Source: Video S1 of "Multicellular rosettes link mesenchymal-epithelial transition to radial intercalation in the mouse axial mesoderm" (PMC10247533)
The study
The authors use fixed and live mouse embryos, including mutants for the polarity protein Par3, to study how axial mesoderm cells form the node and notochordal plate, an epithelium on the distal surface of the embryo.

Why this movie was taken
It is part of the basic description of cell behaviour in embryos that are not Par3 mutants. A live, intact Ttr-Cre; Rosa26 mTmG/+ embryo was dissected at about E7.25, mounted distal side down in a collagen matrix and imaged by confocal microscopy. Membrane-GFP (green) marks visceral endoderm cells, which form the surface layer; membrane-Tomato (magenta) marks all other cells, including axial mesoderm. Top panel: maximum-intensity projection. Bottom panel: optically reconstructed transverse view at the dashed line, with the embryo's outer surface towards the top. One stack every 12 min, 19 frames, clock 0.0 to 3.6 h. Scale bar 25 µm.

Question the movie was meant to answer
How do axial mesoderm cells and the surface endoderm cells change in shape, position and arrangement relative to each other over time?

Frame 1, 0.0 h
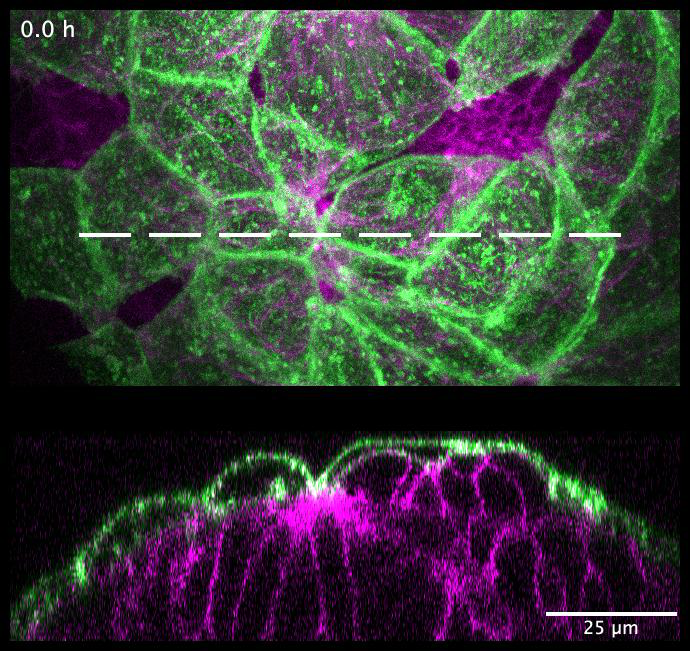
The distal tip of this embryo is a stack of tissues undergoing gastrulation. On the outside is visceral endoderm, labelled by membrane-GFP. Beneath it lie membrane-Tomato cells: rounded ones just under the sheet, probably axial mesoderm, and tall columnar ones whose borders run up toward the surface. The columnar cells could be epiblast or axial mesoderm already elongating, since no marker separates them here. From other work, node precursors first assemble beneath the surface, and their small apical faces then appear between the broader visceral endoderm cells (PMC7618925), forming the node and notochordal plate, which later help set left-right asymmetry and pattern the neural tube. The movie asks how cells from below gain a place on a surface that is already covered.

At the start, endoderm still covers most of the surface as broad, thin cells, and in section it arches over a group of rounded Tomato cells packed directly against its underside. These have not yet emerged. Near the centre, endoderm borders converge on a point flanked by tiny Tomato-only openings; in section, the sheet dips there onto a dense Tomato focus. This could be mesoderm membrane gathered where cells are starting to insert, though one frame cannot show that. Larger GFP-free gaps elsewhere, one already showing a network of Tomato outlines, mean the endoderm is interrupted, perhaps by definitive endoderm or earlier-inserted cells.

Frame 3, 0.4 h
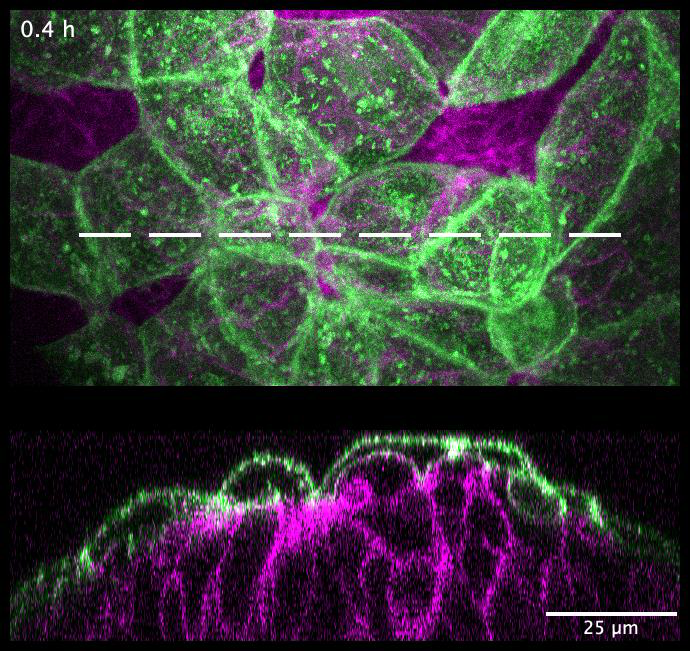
The surface endoderm is remodelling faster than the mesoderm is emerging. On the flank of the dome, the endoderm changes from broad, flat cells to compact, rounded profiles between 0.2 and 0.4 h: one rounded GFP cell now stands out from the surface, and next to it a second, strongly labelled area gains a new border. In section, this second area corresponds to a round GFP-outlined body tucked beneath the sheet. Such quick rounding in neighbouring profiles could be a division, with the two as daughters, but no division figure is visible. An endoderm cell detaching from its neighbours, or being squeezed under them, would look similar.

The rounded Tomato cells remain covered. Endoderm membrane now traces their domes closely, so the two layers are in intimate contact, but no cell there has broken through. At the central dip, the Tomato focus and small openings persist, which argues against a momentary fluctuation, though they have not clearly enlarged.

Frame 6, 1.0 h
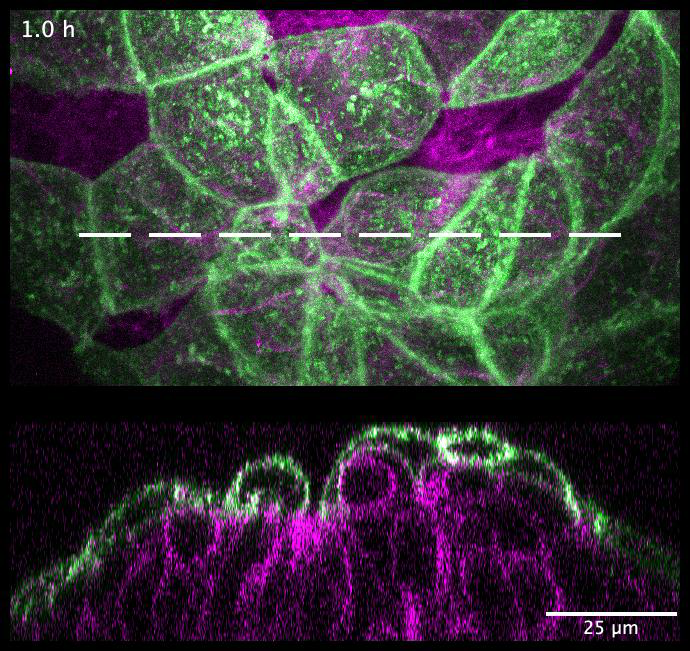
The two rounded endoderm cells spread back into the sheet, which weakens the idea that they were detaching and favours a division seen near its end. By 0.6 h the protruding cell has flattened. The body tucked beneath the sheet lengthens into a thin profile by 0.8 h, and broad cells with fresh-looking straight borders then lie side by side. No chromosomes are labelled, so division remains an inference.

Under the neighbouring endoderm dome, a small Tomato profile beside the central focus grows into a clear ring, from roughly 6 to 11 µm, and presses against the inner membrane of the arch. This is probably a mesoderm cell pushing up or rounding there, though a bleb or a changing cut through the cell could look similar. It is still covered.

At the central dip, one opening now enlarges into a wedge between endoderm cells, and in section Tomato membrane lies at the base of a cleft with little GFP across it. Endoderm contacts are probably parting here, while other small gaps narrow, so the retreat is local.

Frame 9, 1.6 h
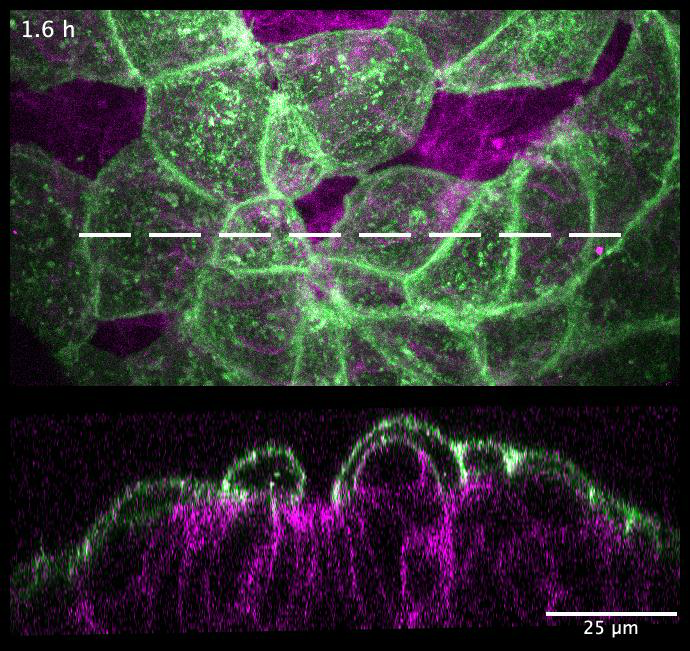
Mesoderm is probably gaining surface here as endoderm cells part above it, rather than by rising over them. The central wedge broadens steadily into a polygonal opening about 12 µm across, its area almost tripling. In section, the cleft widens from about 2 to 6 µm, and its floor is dense Tomato membrane with almost no GFP, set well below the shoulders of the endoderm. Because the opening widens in the surface view too, this is not just a shifted cut. Tomato borders running down from the floor suggest that several cells converge there with narrow tips. Either endoderm retraction or spreading of those tips could widen the gap. Opening is not confined to the centre: the larger GFP-free gap grows by about 40%, mostly after 1.4 h, as endoderm margins around it draw back. The lower-flank gap only rounds up, losing its narrow end.

Under the neighbouring arch, the Tomato ring stretches into an oval by 1.2 h, then into a broad dome that fills the arch. It was thus more likely a bulge or bleb than a separately rounded cell. The endoderm's inner GFP membrane stays continuous over it, and the arch itself rises. The dome stays covered: pushing from beneath has not opened the sheet here, whereas separation at endoderm contacts has.

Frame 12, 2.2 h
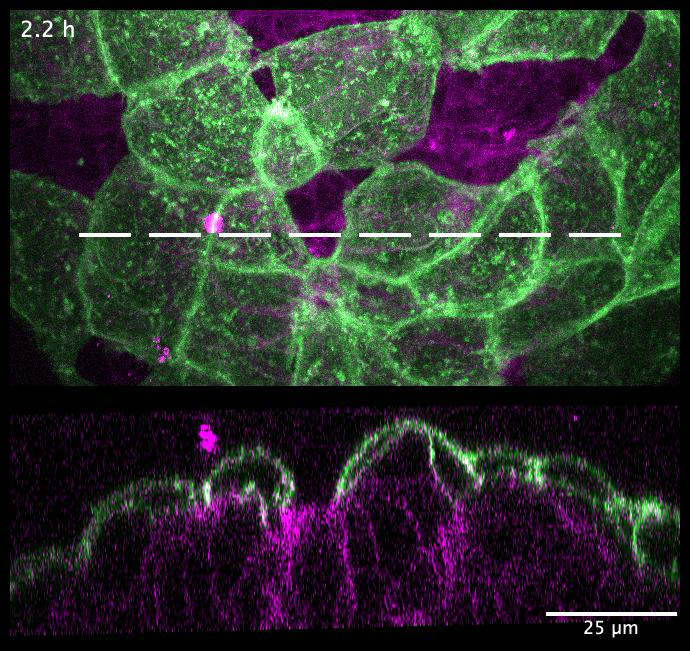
Mesoderm gains more surface as the central endoderm contact keeps unzipping. The opening lengthens from about 12 to 17 µm, cutting past the section line, and also becomes wider, so its area nearly doubles to about 125 µm²; at its other end a narrow arm reaches toward the larger GFP-free gap. That larger gap grows by about another 40%, so endoderm is giving way at two neighbouring sites. In section the cleft widens from roughly 6 to 8 µm, mainly because the endoderm cell on one side shifts away while the opposite edge holds, so displacement of whole cells within the sheet probably contributes as well as any local retraction.

On the cleft floor, Tomato borders now flank a paler interior, and outlines divide the opening into a few compartments, so more than one cell is exposed. These cells are probably broadening their narrow tips, though a shifted cut could contribute. Their surface remains recessed.

Beneath the neighbouring arch, the endoderm cell is indented almost through its thickness, yet nothing emerges. Its inner GFP membrane has risen to meet the outer one at the crest, with one limb descending steeply from there. The space enclosed is GFP-free, so it lies outside the endoderm cell: probably a mesoderm bulge whose own Tomato outline is no longer resolved, or a fluid pocket. The outer membrane stays unbroken.

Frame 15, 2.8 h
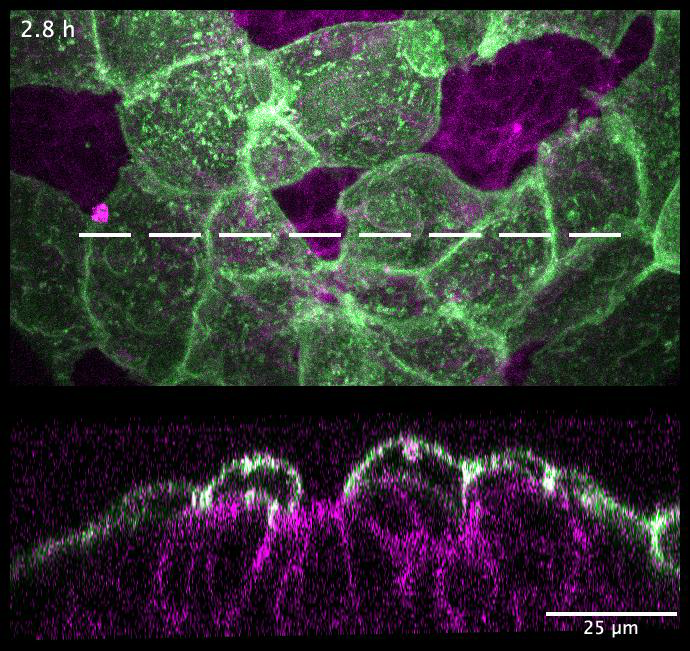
The central mesoderm surface is being reshaped more than enlarged. Its opening broadens at one end from about 11 to 13 µm, but endoderm closes most of the narrow arm that had reached toward the larger gap, and the cleft stays near 8 µm across in section. Tomato membrane now spans a flatter floor, with borders running down from it, as expected if the exposed tips are widening into apical surfaces. It remains recessed, though less deeply because the neighbouring endoderm arch flattens.

Exposure is not one-way: endoderm seals a small gap beyond the compact GFP cell, which becomes angular beside a dense, spiky membrane focus, perhaps under contraction or traction. The larger gap meanwhile expands, widening the exposed network of Tomato cell outlines beside a ragged endoderm margin.

Within the arch, the push from beneath is given up. The GFP-lined hollow narrows to a flask at 2.4 h, then to a ring about 4 µm wide under the crest at 2.6 h, and finally to a spot. A GFP-positive inner membrane now spans the arch about 7 µm below the outer one, so the endoderm cell has regained its thickness where it had been squeezed thin. The mesoderm bulge has probably withdrawn, leaving a pinched-off remnant, though the section passing to the edge of the indentation could look similar.

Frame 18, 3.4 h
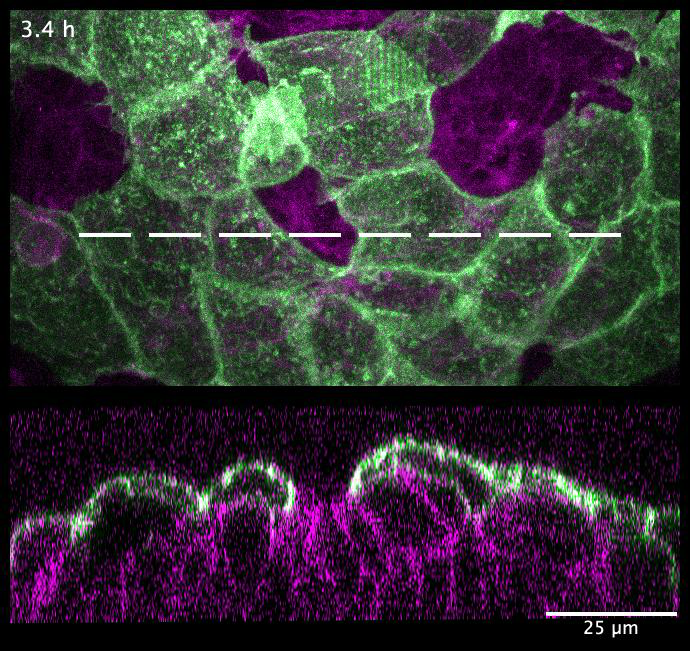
Mesoderm exposure resumes at the centre as endoderm retreats from both sides. The opening lengthens to about 21 µm, and in section its endoderm edges part from roughly 8 to 10 µm, mostly by 3.2 h, then hold. Several Tomato borders still funnel up to the recessed floor, so a cluster of cells probably shares this exposed patch, with tips only partly widened.

The neighbouring arch now resolves into a GFP-bounded crescent of endoderm above a Tomato-lined dome, so mesoderm lies beneath a complete endoderm cell and has not renewed its deep indentation. The crescent thins from about 7 to 4 µm, its bulk shifts away from the cleft and its upright junction gives way to a wedge, as if the endoderm cell is spreading or being displaced that way.

The compact endoderm cell's spiky focus spreads into a broad, ruffled fan, suggesting protrusive crawling over a neighbour. A small gap reappears beside it, so the earlier sealing was temporary. The larger gap loses its distal arm but broadens elsewhere, so endoderm is still rearranging, not uniformly retreating.

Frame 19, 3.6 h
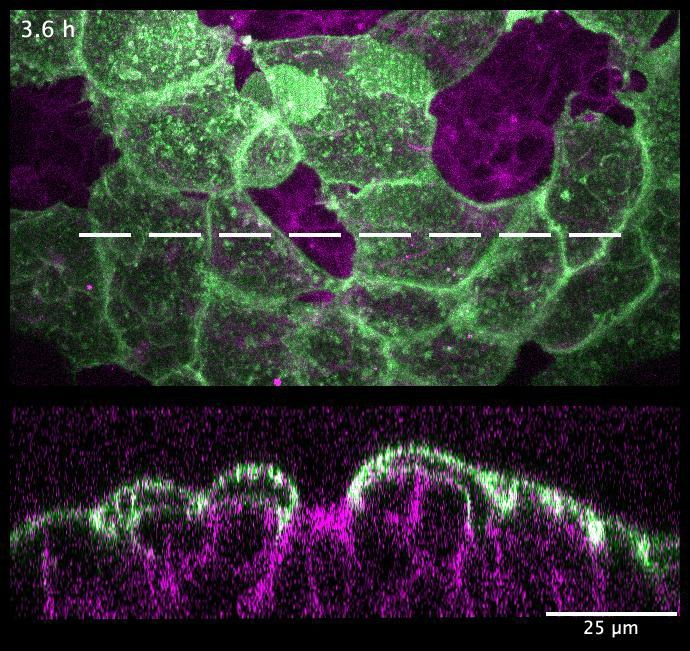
Mesoderm exposure is still growing along the opening, not across it. The central opening lengthens by nearly 3 µm in 12 min, to about 24 µm, and its area rises by about a tenth, while its endoderm edges stay about 10 µm apart in section. Between them, the converging Tomato streaks become a dense, nearly continuous band across the floor, with borders descending below. This probably reflects the cells' tips meeting as a flatter apical surface, though a shifted cut could contribute, and no polarity marker confirms it. The surface is still recessed.

Narrow Tomato-only slits appear at endoderm contacts beside and just beyond the opening, so loosening may be spreading; one frame cannot show whether they last.

The compact endoderm cell rounds up, while its ruffled fan becomes a smooth patch beyond a narrow, bright waist. This is probably a flattening lamella over its neighbour, since a similar smooth patch has lain over another corner of that neighbour since about 2.8 h; late division is possible but less likely. Beneath the neighbouring arch, endoderm still covers mesoderm, so in this section, over 3.6 h, emergence occurs where contacts part.

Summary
At the distal tip, axial mesoderm probably gains a place on the surface where visceral endoderm contacts separate above converging mesoderm tips. At 0.0 h, endoderm borders meet over a dense membrane-Tomato focus, with tiny openings beside it and Tomato borders running down from it; some of these elongated cells may be axial mesoderm already gathered beneath the sheet. From 1.0 to 1.6 h the central contact opens to about 12 µm. It lengthens to 17 µm by 2.2 h, widening as well as neighbouring endoderm shifts outward, is reshaped around 2.8 h while endoderm closes a side arm, and reaches about 24 µm by 3.6 h, still growing. In section the cleft widens to about 10 µm, and its floor changes from a focus to a flatter, nearly continuous Tomato band, still recessed. A larger neighbouring gap, open from the start, holds near 300 µm² until about 1.4 h, then grows to almost 800 µm². Beneath the adjacent endoderm arch, mesoderm bulges at 1.0 h and a GFP-free hollow indents the endoderm almost to its outer membrane by 2.0–2.2 h; by 2.8 h it has withdrawn without breaking through. Small gaps elsewhere close and reopen.

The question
The movie answers this partly. It shows clearly that the endoderm at the centre changes from nearly continuous cover (0.0 h) to a sheet parted over a Tomato-positive patch (2.2, 2.8 and 3.6 h), in both surface view and section. Endoderm cells move aside and reshape, while the mesoderm stays below their shoulders. Borders converging on the patch, and outlines dividing it, suggest a cluster sharing one site and broadening its tips, not cells emerging singly, but individual mesoderm cells cannot be followed. The movie does not show whether mesoderm drives the parting or fills space left by endoderm, nor whether the exposed membrane is apical. The central patch never becomes flush with the endoderm, and the section does not cross the larger gap, whose Tomato cells could be mesoderm or definitive endoderm.

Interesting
1. The Tomato focus exists before the opening enlarges (0.0 h). Mesoderm cells may assemble a shared, rosette-like apical centre under the endoderm, then emerge together. Confidence is moderate: in a ZO-1-GFP control movie of the same study, dense junctional foci build up beneath continuous endoderm contacts for hours before a many-celled patch opens between them. Mosaic membrane labelling would resolve the cells here, Par3 and aPKC staining before exposure would test polarity, and Par3 mutants would test whether the focus needs it.

2. Pushing and parting look separable. Beneath the arch, something indents an endoderm cell nearly to its outer membrane (2.0–2.2 h), yet the cell stays intact and regains its thickness (2.8 h). Where endoderm contacts separate, the two main openings grow overall, even though small gaps reseal. Endoderm junctions may therefore determine where mesoderm emerges. The indentation and recovery are clear; what fills the hollow, and the mechanism, are guesses. Live E-cadherin and myosin reporters, with laser cuts of endoderm contacts or of the Tomato focus, could separate pulling from pushing.

3. A compact endoderm cell beside the opening has a bright, then spiky focus (1.8–2.8 h), a ruffled fan (3.4 h), then a smooth GFP patch beyond it (3.6 h). It is probably extending a lamella over its neighbour, because a second smooth patch spreads over the same neighbour from about 2.8 h; division is less likely. Confidence is low. Nuclear and F-actin reporters, imaged faster, would distinguish these.

